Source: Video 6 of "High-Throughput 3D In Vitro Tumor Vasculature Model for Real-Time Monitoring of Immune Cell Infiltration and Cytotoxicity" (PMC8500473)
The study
The authors grow human endothelial cells (HUVECs), lung fibroblasts and colorectal cancer cells together in fibrin gel in an injection-molded microfluidic chip. After 5 days there are perfusable vessels and cancer cell clusters; primary human natural killer (NK) cells are then put into the vessels and filmed for up to 24 h.

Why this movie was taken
It is one of a set comparing NK cells with different colorectal cancer lines; this is a cropped view, listed as the LoVo line. Red: vessels (lectin). Green: cancer cells (EpCAM). White: NK cells (CellTrace Far Red). Blue: dead cells. The paper notes that lectin can also stain LoVo cells, giving yellow overlap; little yellow is evident in the two frames checked, so the line rests on the caption. Single merged panel, 129 frames; the printed clock, apparently h:min, runs from 12:00 to 22:40, about 5 min per frame. Scale bar 100 µm. The NK cell dose is not stated for this movie.

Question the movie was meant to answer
Where do the NK cells go over time, and does the dead-cell signal change, in which cells and when?

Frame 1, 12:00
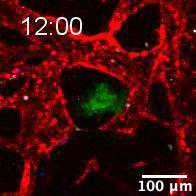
HUVECs have assembled into a branching, lumen-bearing network around a LoVo colony, which sits in a pocket of fibrin between the vessels. Lectin outlines the vessel walls, and the EpCAM-positive colony, about 90 µm across, lies close to the endothelium on one side. The lung fibroblasts are unlabelled; in such cultures they normally supply growth factors and matrix that support vessel formation.

NK cells put into the lumens must adhere to endothelium, cross it and crawl through fibrin to reach the tumour. On contact, they typically kill by releasing perforin and granzymes or by engaging death receptors. The movie tests whether they make that journey and whether death follows in the cancer cells or elsewhere.

Infiltration is already about 12 h old: the wider film of this same culture starts at 00:00 with NK cells present. There, NK signal reached this colony from the adjacent wall and overlay it for most of 04:35 to 07:00, yet no dead-cell signal followed in the colony by 12:00. NK cells are now sparse: one lies over a broad vessel, one at the wall beside the colony and an elongated one at a corner of the tumour pocket. Others lie over gaps between vessels, so some have probably left the lumen, although a flattened view cannot prove depth. The few dead-cell signals lie along vessels or in the matrix. The tumour therefore appears intact despite earlier NK visits.

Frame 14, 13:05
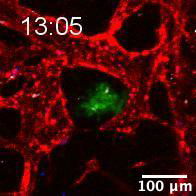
NK cells are back on the LoVo colony. The cell at the adjacent vessel wall probably made the short crossing: an NK signal moved from that wall to the colony edge by 12:30, lay inside the EpCAM area from 12:35 and was in the upper lobe by 12:45, where NK signal stayed until 13:05. A second appeared at the matrix-facing margin from 12:55, so two overlie the colony at 13:05, although depth is unresolved and identities between frames are inferred. Contact would let NK receptors sample tumour ligands before killing. No dead-cell signal has appeared there and EpCAM is unchanged, so killing has not begun detectably. Since NK signal had already overlain this colony for hours earlier in the same culture, recent arrival alone does not explain the delay; these cells may be only scanning, or delivering sublethal hits.

Elsewhere, NK cells in the matrix gaps keep changing position and shape, by roughly 30 µm in 10 min if the same cells are followed, which fits active crawling. The round NK cell over the broad vessel elongated and then became two bodies by 12:45, through division or separation of overlapping cells. The vessels remain intact, and the older dead-cell signals largely persist outside the tumour.

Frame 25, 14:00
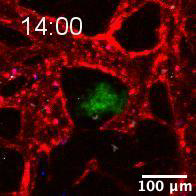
NK cells are scanning the LoVo colony without detectably killing it. The two NK signals over the tumour at 13:05 gave way to signals at its vessel-facing lower margin by 13:25. By 14:00 one curved NK body lies just outside the EpCAM area. If these are the same cells, they crawled across or along the colony and disengaged within an hour. The colony keeps its outline and EpCAM signal and gains no dead-cell signal, so these contacts were probably non-lytic, although death can lag behind a lethal hit.

New death appears in the vascular bed instead. Two dead-cell signals emerge around 13:25–13:30 on the vessel opposite, one near the wall bordering the tumour pocket, and persist to 14:00. Their overlap with lectin suggests endothelial cells, but dying NK cells or fibroblasts at another depth could look the same. An NK signal was near the wall site at 13:25, which is suggestive but does not show that it killed there.

More NK cells pass through the lectin-poor gap below the tumour, changing shape and position between frames, consistent with continued crawling through fibrin.

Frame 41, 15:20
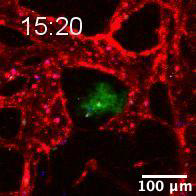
NK cells have re-engaged the LoVo colony, and the first death there follows within minutes of direct contact. A second NK body approaches from the matrix below at 14:15–14:20 and meets the one already at the margin, so the bright, compact signal at 14:25 is probably two cells together rather than one dividing. They move over the EpCAM edge by 14:40–14:45. The departure I inferred at 14:00 was therefore probably only a brief excursion along the edge.

A faint dead-cell signal appears at about 15:00 where NK signal lay 15–20 min earlier, and it strengthens slowly and holds its place through 15:20. Its position and timing fit a lytic hit, in which membrane damage lets the death dye in, although a dying NK cell would look similar. Meanwhile one NK body stays nearly still over the colony's centre from 15:00 to 15:15, without death there yet, while another remains at the margin beside the new signal. EpCAM is otherwise unchanged, so any killing is local.

In the vessel opposite, dead-cell signals persist while the walls remain continuous, showing no vascular collapse.

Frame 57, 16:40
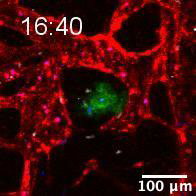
Cell death is now established in the LoVo colony. The dead-cell signal at its matrix-facing edge strengthens by 15:35 and stays in place through 16:40, so it was a real loss of membrane integrity. A second signal emerges deeper in the EpCAM area at about 15:45–15:50 and grows steadily. It appears where an NK body had stood nearly still from 15:00 to 15:15, so a lag of about half an hour after a lytic contact is plausible. The NK body that overlies this spot at 16:15 arrives after death has begun and cannot have started it. NK cells move away while the signal stays, which favours a killed tumour cell over a dying NK cell, though the overlap in projection cannot prove which cell died. NK cells had also been touching this colony for hours, so any single contact is a weak suspect.

By 16:40 NK cells sit along the colony's far flank and at the vessel wall beside it, while others move through the matrix below, so recruitment or chance traffic continues. Successive hits by moving NK cells would fit serial killing, but the killers cannot be identified. EpCAM outline and vessel walls persist. Persistent dead-cell signals over the surrounding vessels also become slightly more numerous, so death is not confined to the tumour.

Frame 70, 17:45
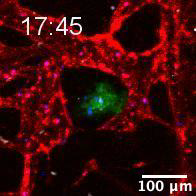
Killing in the LoVo colony is spreading from its first foci. The marginal and central dead-cell signals persist, and at 16:50–17:00 a further signal appears beside the central one, as an NK body reaches that edge; it remains through 17:45. Neighbouring tumour cells are therefore probably losing membrane integrity, although fragmentation of one dying cell could also split the signal. Fainter specks emerge at the left flank from about 17:10–17:25, where two NK bodies had lingered within roughly 20 µm from 16:40 to 17:05, so delayed death after that contact is plausible.

NK cells keep working the same region. A compact one sits deeper in the colony at 17:10, and at 17:45 NK signal coincides with the central dead-cell signal. Because that death preceded this overlap, the NK cell is more likely contacting an existing corpse or its neighbours than causing it, but a dying NK cell is not excluded.

The EpCAM-positive mass keeps its outline, so loss of viability is outpacing any visible disassembly. Vessel walls remain continuous, while persistent dead-cell signals over them rise modestly, more slowly than in the colony.

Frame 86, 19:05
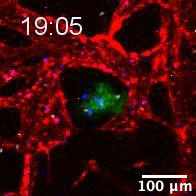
The LoVo colony gains a third focus of death, and the central one enlarges under a lingering NK cell. The left-flank specks noted at 17:45 strengthen steadily from 18:00, are clear by 18:40 and stay through 19:05. The slow build-up fits dye entering and binding nucleic acid. An NK body near that flank at 18:10 came after the signal had started, so the NK cells there before 17:10 are better suspects. This focus lies at or just outside the EpCAM edge, so a dying NK cell or fibroblast remains possible.

In the centre, an NK body stays almost still just below the corpse from 17:50 to 18:10, and dead-cell signal strengthens at that very spot between 18:00 and 18:20, about 13 µm from the original focus. This is the closest match in place and time between NK dwell and death so far, although signal there was already faintly present. NK signal then keeps moving around the centre until about 18:40 while the dead signal stays, which argues that the dead cells are not the NK cells. By 18:50, NK cells reach the vessel-facing flank and lower margin; at 19:05 the former shows no death yet.

Most of the EpCAM-positive mass remains, and the vessels stay continuous. Vascular dead-cell signals shift or fade individually without a clear net rise in this interval.

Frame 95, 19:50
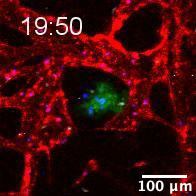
The LoVo colony is in a lull: its three foci of death hold their places, and only the central one brightens. No distinct new focus appears, beyond at most a faint trace in the upper lobe, even though NK cells keep visiting. An NK signal remains at the vessel-facing flank throughout, shifting along the edge and stretching just outside it at 19:40 before overlying EpCAM again at 19:50. If this is one cell, it has patrolled for 45 min without detectable killing. Scanning, a failed synapse or exhausted granules could explain that, or lysis may lag behind contact.

On the damaged side, NK signal overlaps the marginal corpse at 19:10, clears by 19:20, then reappears between the marginal and central foci at 19:30. Another body reaches the upper left edge by 19:50. This turnover fits mobile NK cells passing among live and dead cells.

Most EpCAM signal persists. Death over the vessels does not share the lull: more dead-cell signals become distinct and persist, including in the broad vessel above the colony, while the walls remain continuous. The tumour and the vascular bed are therefore losing cells on different schedules.

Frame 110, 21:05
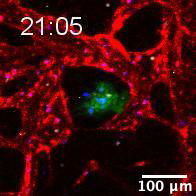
The lull in the LoVo colony has ended: a fourth focus of death appears in its upper lobe, within the EpCAM area. Its signal becomes distinct at about 19:55, strengthens until about 20:40 and persists to 21:05. Earlier foci hold their places, although the left-flank signal elongates, perhaps as that corpse fragments or shifts.

The NK cell patrolling the vessel-facing flank probably did not make this kill. If it is one cell, it stayed at that edge until about 20:40, then moved inward by roughly 15 µm per 10 min, nearing the new focus only after death had appeared. The NK signal at the upper left edge from 19:50 is a weak candidate: it came within about 15–20 µm only as the signal was emerging. It then settled between the left-flank and upper-lobe foci, where a faint, almost fixed NK signal remains from 20:30, perhaps an arrested cell or a fragment. Delayed lysis from an earlier contact, or spontaneous death, is equally possible.

One compact NK cell stays almost fixed over the vessel left of the tumour, suggesting firm adhesion or arrest, while others keep relocating through the matrix. Vessel walls remain continuous, but persistent dead-cell signals over them become somewhat more numerous, so death in the vascular bed continues.

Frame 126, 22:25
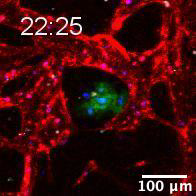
The LoVo colony gains a fifth focus of death, on the vessel-facing flank that had so far been spared. This dead-cell signal emerges within the EpCAM area at 21:55, is distinct by 22:00–22:05 and persists at 22:25. An NK cell patrolled this edge from about 18:50 to 20:40, and a faint, nearly fixed NK signal then lay about 10 µm from the site from 20:55, so delayed death after contact is plausible. An elongated NK body also passed within about 17 µm at 21:40. A contact between frames, or death unrelated to NK cells, is not excluded.

Meanwhile, the NK signal in the upper lobe, if one cell, shuttles between its inner part and tip, overlying the dead focus there at 21:15 and curling beside it at 22:00. It stretches at the outer edge by 22:10, then rounds up near the left-flank focus. A second NK body works the lower colony from about 21:40, moves along the matrix-facing margin by 22:10 and leaves the pocket by 22:25. That behaviour suggests continued search after target death.

Earlier foci persist and the EpCAM area is undiminished, so death is now scattered across the colony without gross disassembly. Vessels stay continuous, with no clear further rise in death over this interval.

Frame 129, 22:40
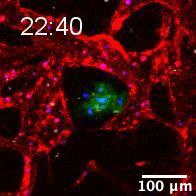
NK cells are still searching the LoVo colony as the movie ends, and contact again outpaces detectable death. The rounded NK cell near the left-flank focus, if one cell, moves beside the central corpse by 22:30 and toward the matrix-facing side by 22:35. That is roughly 15–20 µm per 5 min, consistent with active crawling past dead targets rather than lasting arrest. The faint NK signal at its former place was already fixed there two hours ago, so it is a separate arrested cell or remnant, not a piece just left behind.

A second NK signal appears just outside the lower vessel-facing margin at 22:30, overlies the EpCAM edge by 22:35 and lies flattened along it at 22:40. It may be the cell that left the colony's lower margin and lay below the pocket at 22:25, so this could be a return visit rather than new recruitment.

The five foci persist, including the newest, and no sixth is distinct. Over the movie, the strongest new death lies in and beside the colony after NK contact, but dead-cell signals over the vessels have also multiplied although the walls stay continuous. This fits NK killing of LoVo cells alongside a background of vascular-bed death. Without an NK-free comparison here, spontaneous death remains possible.

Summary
HUVECs form a lumen-bearing network around a LoVo colony in fibrin. NK cells loaded into these vessels must adhere, exit, crawl to the tumour and engage target cells. Crossing itself was not resolved, but NK signal moved from the adjacent wall to the colony edge by 12:30 and overlay EpCAM from 12:35. This was not the first contact: in the wider film of the same culture, NK signal already overlay this colony for most of 04:35 to 07:00, without detectable death. Sparse NK cells then repeatedly touched, left and revisited it. Membrane integrity was lost at separate sites: the matrix-facing edge (15:00), the centre (15:45–15:50, enlarging from 16:50 and 18:00), the left flank (from about 17:10–17:25, clear by 18:40), the upper lobe (19:55) and the vessel-facing flank (21:55). Foci persisted, and the EpCAM area and colony outline were undiminished at 22:40. Vessels stayed continuous, but persistent dead-cell signals over lectin rose from one or two at about 12:15 to roughly 15 by 17:40 and more than 20 by 21:00. The pattern fits slow, focal NK killing together with some vascular-bed death.

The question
The movie answers it partly. NK cells occupy vessel walls and matrix at 12:00, overlie the colony from 12:35 and keep visiting it to 22:40. Dead-cell signal clearly rises: none in the colony until 15:00, marginal and central foci by 16:00, a left-flank focus by 18:40, four foci by 20:10 and five from 22:00. Most overlie EpCAM, so LoVo cells probably died, although the left-flank focus lies at or outside its edge. NK signal lay on or within about 10 µm of the marginal and central sites in the hour before signal appeared or strengthened there, but not unusually near the upper-lobe or vessel-facing sites. Lectin-overlapping signal also rises, in cells that cannot be identified. Flattened depth, uncertain NK identities and no NK-free control here leave the killer, and sometimes the victim, unproven.

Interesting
1. Death begins about 10 h after the first NK signal over this colony, yet at the margin it follows a direct overlap by only 15–20 min. New foci then appear about 1–2.5 h apart. Most contacts may be non-lytic, or sublethal hits may accumulate; cytotoxic T cells can kill solid-tumour targets that way, through serial hits integrated over time [PMC8410835]. Confidence is high for the long lag and low for its cause. Calcium and caspase or granzyme reporters in LoVo cells, with 3D NK tracking at 1 min intervals, would separate these.

2. NK signal repeatedly passes or overlaps existing corpses, notably the central one at 17:45, 18:25 and 22:30. Corpses might attract or retain NK cells, or these may be chance crossings in a small colony that is rarely without an NK cell. Confidence is low. Compare dwell times near laser-killed and live LoVo cells against randomised tracks.

3. Dead-cell signal accumulates over lectin-positive vessels without visible collapse. The study's HT29 and SW48 films also show a late rise, so it is not peculiar to LoVo. It could mark endothelial turnover, imaging damage, dying NK cells, trapped debris or NK attack; cytokine-activated but not resting NK cells lyse HUVECs in other work [PMC3002963]. I am confident in the rise and unsure of its source. Use nuclear-labelled HUVECs, NK-free chips and a dextran leak assay.

